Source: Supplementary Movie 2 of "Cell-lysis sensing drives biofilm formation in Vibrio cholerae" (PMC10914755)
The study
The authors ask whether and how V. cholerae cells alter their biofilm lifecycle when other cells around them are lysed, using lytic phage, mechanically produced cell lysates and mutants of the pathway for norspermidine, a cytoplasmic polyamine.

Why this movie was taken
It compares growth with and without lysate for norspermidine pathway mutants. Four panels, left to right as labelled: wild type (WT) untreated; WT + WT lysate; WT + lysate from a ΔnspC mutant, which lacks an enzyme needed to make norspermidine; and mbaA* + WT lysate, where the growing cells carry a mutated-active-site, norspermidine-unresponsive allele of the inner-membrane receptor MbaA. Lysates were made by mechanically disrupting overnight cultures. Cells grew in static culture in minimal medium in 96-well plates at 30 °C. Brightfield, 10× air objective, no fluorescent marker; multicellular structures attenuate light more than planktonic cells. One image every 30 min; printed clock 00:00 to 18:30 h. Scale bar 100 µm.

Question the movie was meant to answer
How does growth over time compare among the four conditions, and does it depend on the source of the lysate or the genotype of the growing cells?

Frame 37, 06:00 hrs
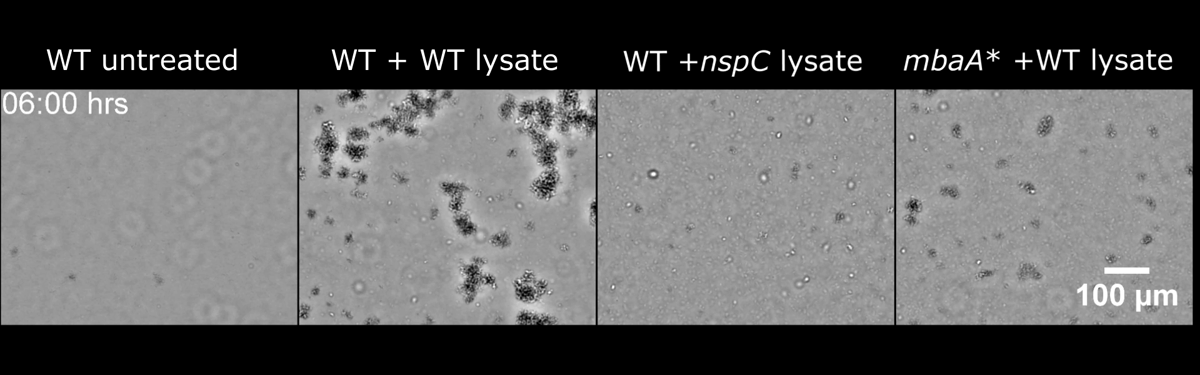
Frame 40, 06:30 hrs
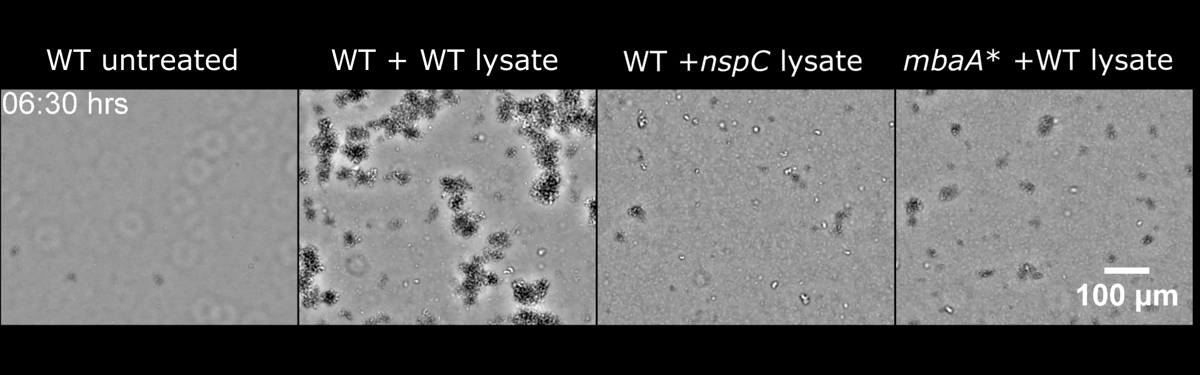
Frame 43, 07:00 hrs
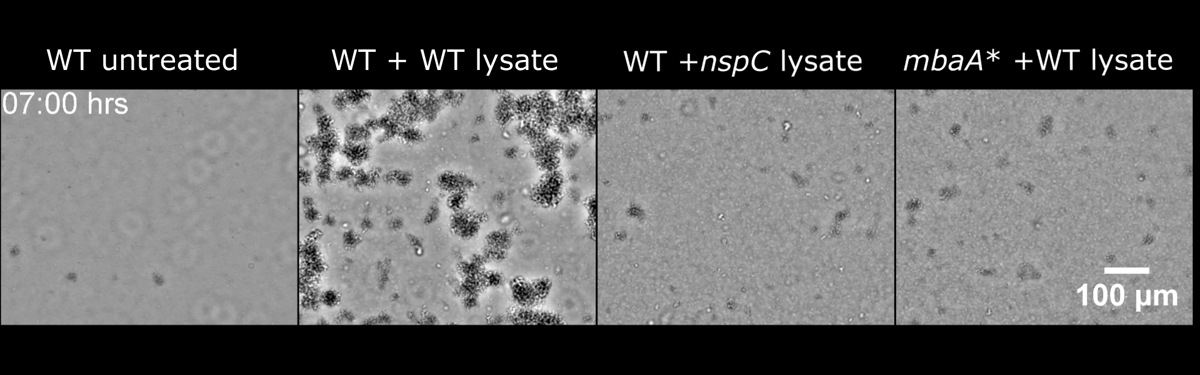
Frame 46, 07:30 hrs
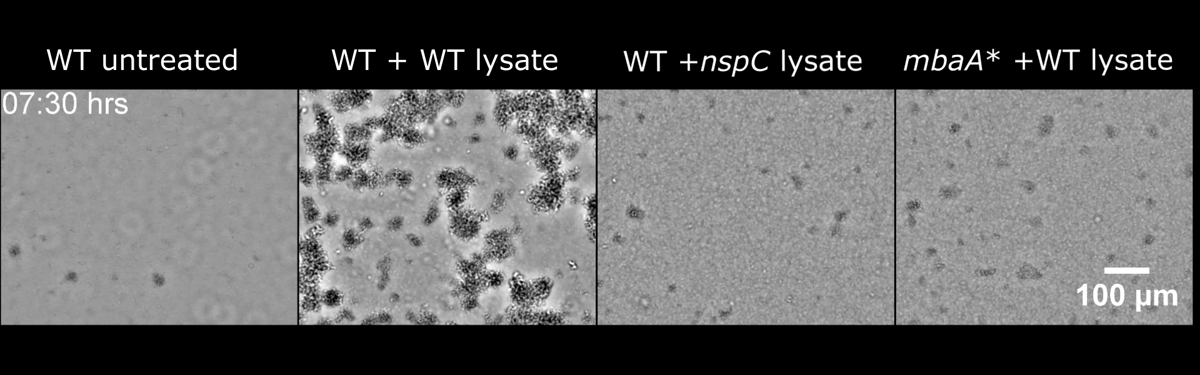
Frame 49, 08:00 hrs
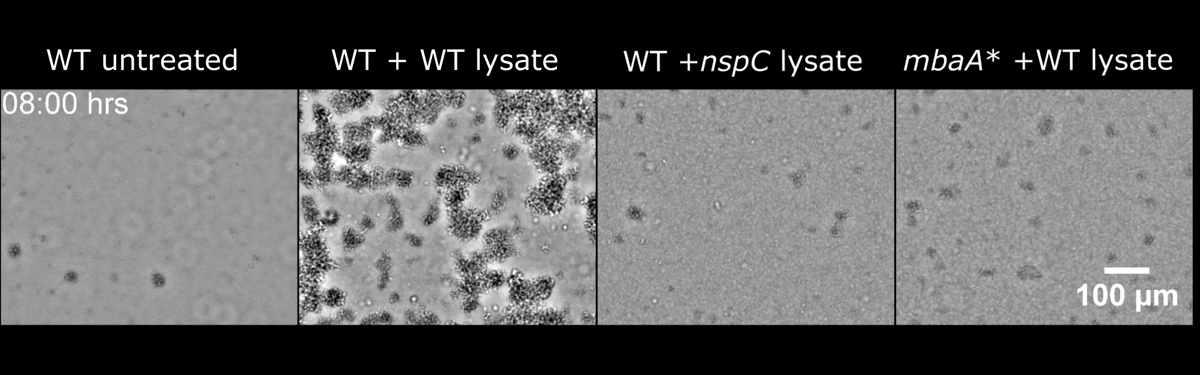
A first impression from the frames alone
Biofilm erodes back toward its early captured skeleton: late-added material leaves first, founding clumps stay. Seen: the aggregates fill out between 06:30 and 09:00, then lose edges and bridges from about 11:00 to 14:00. The compact lobes left at 14:00-18:30 sit close to where the clumps and chains lay at 06:00-06:30; the right-hand chain and the lower lobe of the hook are the clearest cases. Inference: two kinds of biomass may coexist. The oldest, captured clumps would be dispersal-resistant, while biomass added later by marginal growth stays releasable. Norspermidine exposure may have been highest early, so only cells or matrix made then would be locked in. The notes describe erosion but not this match to the early layout. Alternatively, the first clumps are simply thickest and so the last to look pale.

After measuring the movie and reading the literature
Shrinking biofilm keeps its thickest clumps, mostly
As the lysate-treated cholera biofilm shrinks, its thin edges fade first and its dark cores stay; the cores partly match where clumps first formed, but about half of what remains was added later, and darkness (a stand-in for thickness) predicts what stays better than age does.

First, what is missing: no cells were tracked by age and no heights were measured, so the proposed cause cannot be tested directly in this movie. What follows is one field of view, with six lysate panels in all when Movie 4 is added.

When Vibrio cholerae grows with its own lysate, clumps settle and spread until about 09:00, then lose edges and bridges, leaving compact lobes. The reader proposed that the remnant is the first skeleton, and that early biomass is locked in while later biomass stays releasable.

The coincidence is real but partial. The field does not drift and shifted masks overlap far less. Ground covered at 06:00 is kept to 14:00 more often than ground added later (0.85 against 0.50), and the pattern moves back somewhat towards 06:00 (correlation 0.42 to 0.55). Yet less than half of the retained area was present at 06:00, a quarter of the 06:00 footprint is empty at 14:00, and the remnant resembles 08:00-09:00 (0.90-0.93) far more than 06:00 (0.51). All three named features are closer to their 09:00 shape, and a large mass absent at 06:00 persists.

Does age matter beyond thickness? Darkness at peak predicts the remnant better than age in 6 of 6 lysate panels. In this movie age adds almost nothing once several thickness measures are used. Against this, a single-frame thickness measure leaves an age term, and all five Movie 4 lysate panels keep one, most strongly with V. campbellii lysate. Simulated colonies that thin alike, blind to age, produce age terms as large, though not the V. campbellii stratified difference.

Colony by colony, earlier founding goes with slightly higher retention at matched size and darkness in 5 of 6 panels. I first took this as outside the age-blind range. A wider set of age-blind simulations reaches the same values in 25 of 100 runs, and in every run when colonies grow at one rate. The residual therefore cannot separate age from unmeasured height.

The order of loss also appears in Movie 4's one untreated control, so a norspermidine lock-in is not needed. Some fading is optical, since contrast recovers after 14:30.

The source paper plots only the bulk curve and calls it attenuated dispersal. Single-cell imaging has already shown that V. cholerae dispersal begins at the periphery, that about a quarter never leaves, and that the remainder is enriched in the core. The movie is a coarse view of that result. Photoconversion at 06:00 with z-stacks would settle the age question.

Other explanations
1) Age lock-in: early-made cells or matrix resist dispersal. For: 5 of 6 lysate panels have a negative colony-level partial correlation of onset with fraction kept at matched area, darkness and width (-0.31 to -0.44; sixth -0.03; bootstrap CIs exclude zero in 5). An age-locked simulation gives -0.25 to -0.84 (8 runs). Against: this does not discriminate. The first age-blind simulation gave -0.17 to +0.53 (8 runs), but a wider set of 10 age-blind settings gave -0.30 or lower in 25 of 100 runs, with mean -0.31 under a tighter high-pass filter and -0.48 (10 of 10 runs) when all colonies grow at one rate. Late-founded dark colonies keep as much as or more than early-founded pale ones in 5 of 6 panels (n = 2-7 and 9-15 per panel; V. campbellii is the exception, 0.56 vs 0.60). About 8%.
2) Mostly optical: turbidity, focus or contrast filtering hides thin regions that have not left. For: smoothed contrast falls in both the untreated and the WT-lysate panels and recovers after 14:30 in the lysate panel without a new layout; the Methods say local-contrast normalisation suppresses large structures, though whether the movie was normalised is inferred. Against: bridges vanish locally and the plotted biomass falls, though that curve is brightfield too. A contributor, about 30%; not exclusive of the main explanation.
3) Falling norspermidine makes later matrix releasable: untestable, no time course. The untreated Movie 4 control shows the same order (1 of 1). About 3%.
4) Drift or repeated frames: excluded.

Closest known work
Nearest: PMC11627390 (opened; PLoS Biol 2024). Same: V. cholerae dispersal starts at the periphery, about 25% of biovolume never disperses, remaining cells are enriched in the core relative to a random model, and entrapment or a distinct state is proposed. Differs: 5 wild-type biofilms without lysate, single-cell resolution, no test of founding age or multi-clump layout. What is left as new here: only that the same coarse order is visible across 6 lysate panels, plus an unproven age residual.
PMC7768729 (opened; PNAS 2020): residual biomass at 16 h; loosely attached peripheral cells suggested to be those that leave. Differs: bulk biomass.
PMC8079147 (passages; abstract; eLife 2021): norspermidine inhibits dispersal through MbaA. Differs: no spatial order.
PMC11695861 (opened; Nat Commun 2025): as biofilms age, VPS falls and surface trimming turns cell-matrix interactions repulsive, favouring release. This concerns biofilm age, not the relative age of parts, and does not support lock-in.
PMC4511412 (abstract only): quorum-sensing detachment model.

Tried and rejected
Blur widths of 2, 3 and 5 px and thresholds of 8, 12 and 20 do not change the conclusion. In a check the top rows touched the panel border; later calls cropped them. Shifted masks confirm real coincidence (0.51 in place, 0.12-0.23 shifted). Pixel-level age residuals were rejected as proof because age-blind simulation reproduces most of them (the V. campbellii stratified value, 0.314, is not reproduced). My first claim that the colony residual lay outside the age-blind range (8 runs) did not survive the wider set in a check and is withdrawn. Earlier use of Movie 3 as a repeat is withdrawn (no loss phase). Checks failed on library or syntax errors and were rerun as 20 and 33.

